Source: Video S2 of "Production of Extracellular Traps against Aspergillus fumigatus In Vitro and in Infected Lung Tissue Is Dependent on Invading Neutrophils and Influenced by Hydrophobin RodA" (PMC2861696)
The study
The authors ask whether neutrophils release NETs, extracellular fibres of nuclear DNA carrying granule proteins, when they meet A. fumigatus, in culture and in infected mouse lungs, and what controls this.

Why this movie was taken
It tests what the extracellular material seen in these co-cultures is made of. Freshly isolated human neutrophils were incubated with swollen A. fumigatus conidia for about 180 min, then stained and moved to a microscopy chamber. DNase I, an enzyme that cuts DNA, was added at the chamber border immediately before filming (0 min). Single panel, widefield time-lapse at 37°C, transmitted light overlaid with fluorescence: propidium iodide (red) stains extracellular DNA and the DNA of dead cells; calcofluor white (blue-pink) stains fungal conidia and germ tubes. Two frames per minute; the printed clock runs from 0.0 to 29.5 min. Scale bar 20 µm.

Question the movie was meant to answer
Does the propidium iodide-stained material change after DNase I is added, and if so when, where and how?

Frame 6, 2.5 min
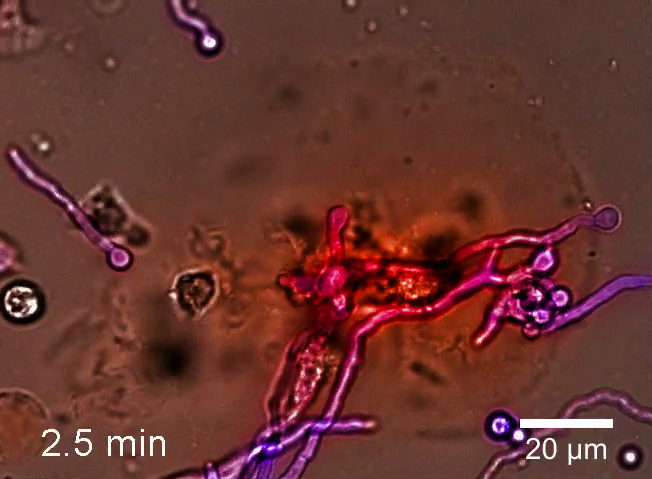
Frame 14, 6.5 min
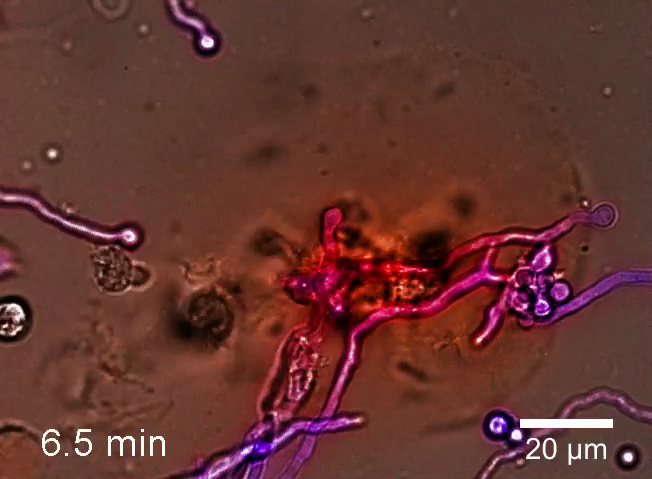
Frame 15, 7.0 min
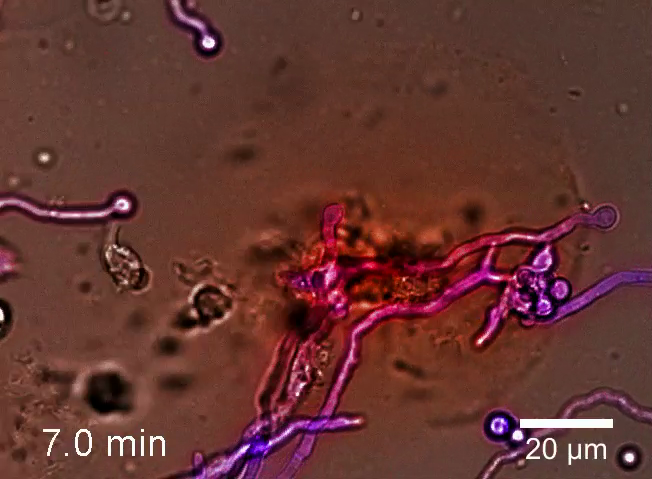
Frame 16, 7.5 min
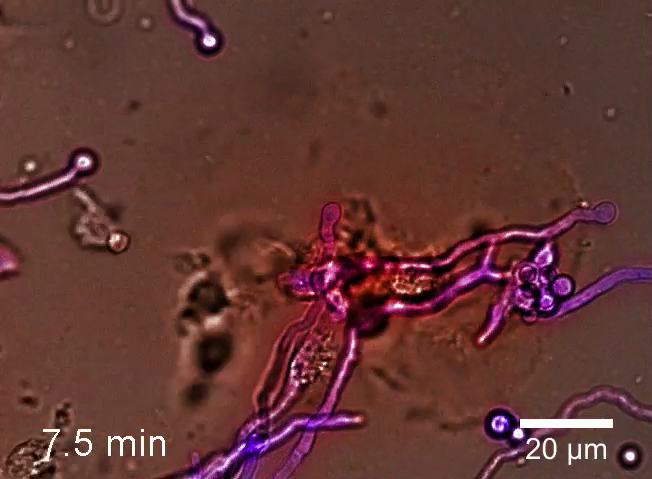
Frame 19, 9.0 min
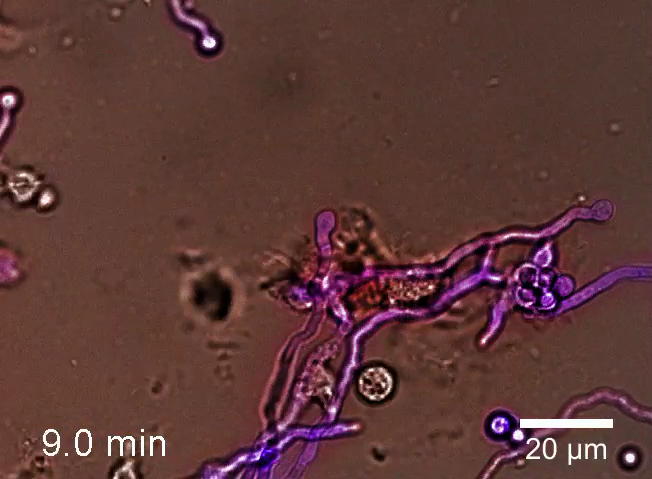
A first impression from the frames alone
The DNA cloud resists for about 6 min, then collapses throughout in about 3 min with no inward-moving front. Seen: only slight fringe dimming by 2.5-5 min, then the haze falls to about half by 7.5 min, a fifth by 9 min and a tenth by 10 min. The core falls at least as steeply as the fringe. Known: DNase I was added at the chamber border, and an entangled polymer can tolerate many cuts before it falls apart. Inference: the mesh may behave like a gel crossing a connectivity threshold, so it keeps its structural function through partial digestion and then loses it suddenly. Late enzyme arrival or flow could produce the same delay.

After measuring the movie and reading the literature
DNA net loosens before its stain disappears
In one filmed neutrophil DNA net, debris caught in the net came loose at about 6 minutes after a DNA-cutting enzyme was added nearby, while some 90% of the DNA stain was still there, and the stain then vanished over about 3 minutes almost everywhere at once.

Neutrophil traps are tangles of chromatin. DNase I was placed at the chamber edge and one large trap around an Aspergillus knot was filmed. The decisive tests, enzyme imaging and a buffer-only addition, do not exist for this movie, so cause is untested.

The first reader's collapse is real. Propidium signal is nearly flat to 6 min, 0.92 at 6.5, about half at 7.5-8 and about a tenth by 9.5-10 min. The slight early dimming is a general offset. There is no inward front: half-times are 7.4 min at the core and 8.0-8.25 at the rim. Bleaching or dye loss is unlikely: one net without enzyme stays bright, and a stained cell brought in late holds its signal.

The timing is in the paper: start at 7 min, finish by 9.5, shown as three stills in Figure 3C. Enzyme was added at the border with no mixing step described, so most of the silence is probably travel. Enzyme that has travelled far would even out over this field in about a minute, and blur would hide a front (inference). Delay and uniformity therefore do not show a threshold.

Debris caught in the cloud is a better probe. Off the hyphae it is frozen to 5.0 min, then loses position: correlation 0.90 at 5.5, 0.73 at 6.0, 0.51 at 6.5 min. Loosening precedes half stain loss in 394 of 429 patches and 21 of 24 coarse blocks, by a median 1.6 min, with about 92% of stain left. Dropping the frozen-patch selection gives 509 of 546. A fixed conidium stays put, and fading cannot mimic this.

Several results limit it. On hyphae the lead is weak, 64 of 104 patches, or absent, 50 of 96 at a stricter threshold; 41 of 506 patches changed even in the silent window; and the cloud swayed as one at 5.0 min, so flow may have helped. Near the knot the lead is 0.8 min. Loosening runs left to right (p=0.003), though stain does not.

My reading is that the cloud lets go of debris before its DNA disappears, most simply because few cuts break connectivity while fragments take longer to shrink and leave. Chromosomes behave this way: rare cuts weaken, frequent cuts disconnect. What remains new is the order of the two events in one NET. Release of the fungus itself was not shown. The delay is ordinary and reported.

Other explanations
1. Transport delay with loss proportional to local enzyme. For: border addition, left-to-right loosening (p=0.003), accelerating loss. By inference, enzyme that has travelled hundreds of um evens out over 100 um within about a minute, so no front is expected. Against: it does not explain debris moving before stain falls. Main cause of the silence 0.8; whole account 0.2.
2. Flow or mixing arriving at 5-6 min shakes debris loose and disperses the net. For: shared sway at 5.0 min, coherence 0.84, and partly coherent motion at 5.5-6.0 (0.56, 0.49). Against: direction changes each frame and coherence falls to 0.05 by 7.0; the hyphal cluster moves only a few px; the cloud returned from small sways earlier without loosening. The free-particle test was inconclusive and there is no buffer control. Raised to 0.2.
3. Neutrophils pulling the net apart. For: active cells at left. Against: haze in the upper cloud also loosens (6.17 min). 0.08.
4. Bleaching, dye loss, focus or display scaling. Against: steady late cell, stable fixed texture, unclipped pixels, Video S1. 0.03.
5. Widefield blur and outgoing fragments hide a stain front. Not excluded, 0.4; 'no front' is a statement about blurred stain, not enzyme action.
6. Yardstick effect: pattern correlation is simply more sensitive than half-stain. A part of the lead may be this, since the lead varies from 1.45 to 2.2 min with threshold. But at threshold 0.6 the stain still stood at 92%. 0.2 as main cause.

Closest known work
Nearest opened for the mechanism: PMC7528058 (passages). Same: cutting chromatin destroys its mechanical connection; a 6-bp cutter lowered stiffness by about 70%, a 4-bp cutter or MNase disconnected it. Differs: single condensed chromosomes, no DNA-mass time course, not NETs.
Nearest opened for the system: PMC9959986 (passages). Same: time-lapse of DNase I on synthetic DNA-histone meshes, with NETs for comparison; freed fragments confuse fluorescence. Differs: hourly frames, gradual fading with DNase I, detachment mainly with serum; no embedded debris.
PMC2861696 (source, passages and Figures 3, 7, S1): same movie, timing only.
PMC3235130 (opened, passages): nuclease solubilises sputum over hours; bulk assay.
PMC7902888 (search opening only): fungal DNase-like protein degrades NETs.
Left as new: in one NET, off-hypha debris is released before half the stain is lost. Nothing on that order was found in 9 searches, which cover titles and abstracts only.

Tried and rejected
Rim erosion of stain: half-times run slightly the other way. Early dimming as digestion: same offset outside the cloud. Saturation plateau: unclipped pixels agree. Texture fading as loosening: simulated 50% fade keeps 0.93. Selection of frozen patches as the source of the lead: unselected patches give 509 of 546. Lead over the whole field including hyphae: not held, 64 of 104 on hyphae. Inward front of loosening: confounded with left-right position, small in a joint fit (-0.1 min per 100 px). Displacement as a loosening clock: contaminated by a shared sway at 5.0 min. Template tracks of the loose hypha and blobs failed after about 6.5 min. Free-particle flow test inconclusive. The lower-left stained disc leaves the field by 7 min, so it is no sentinel.

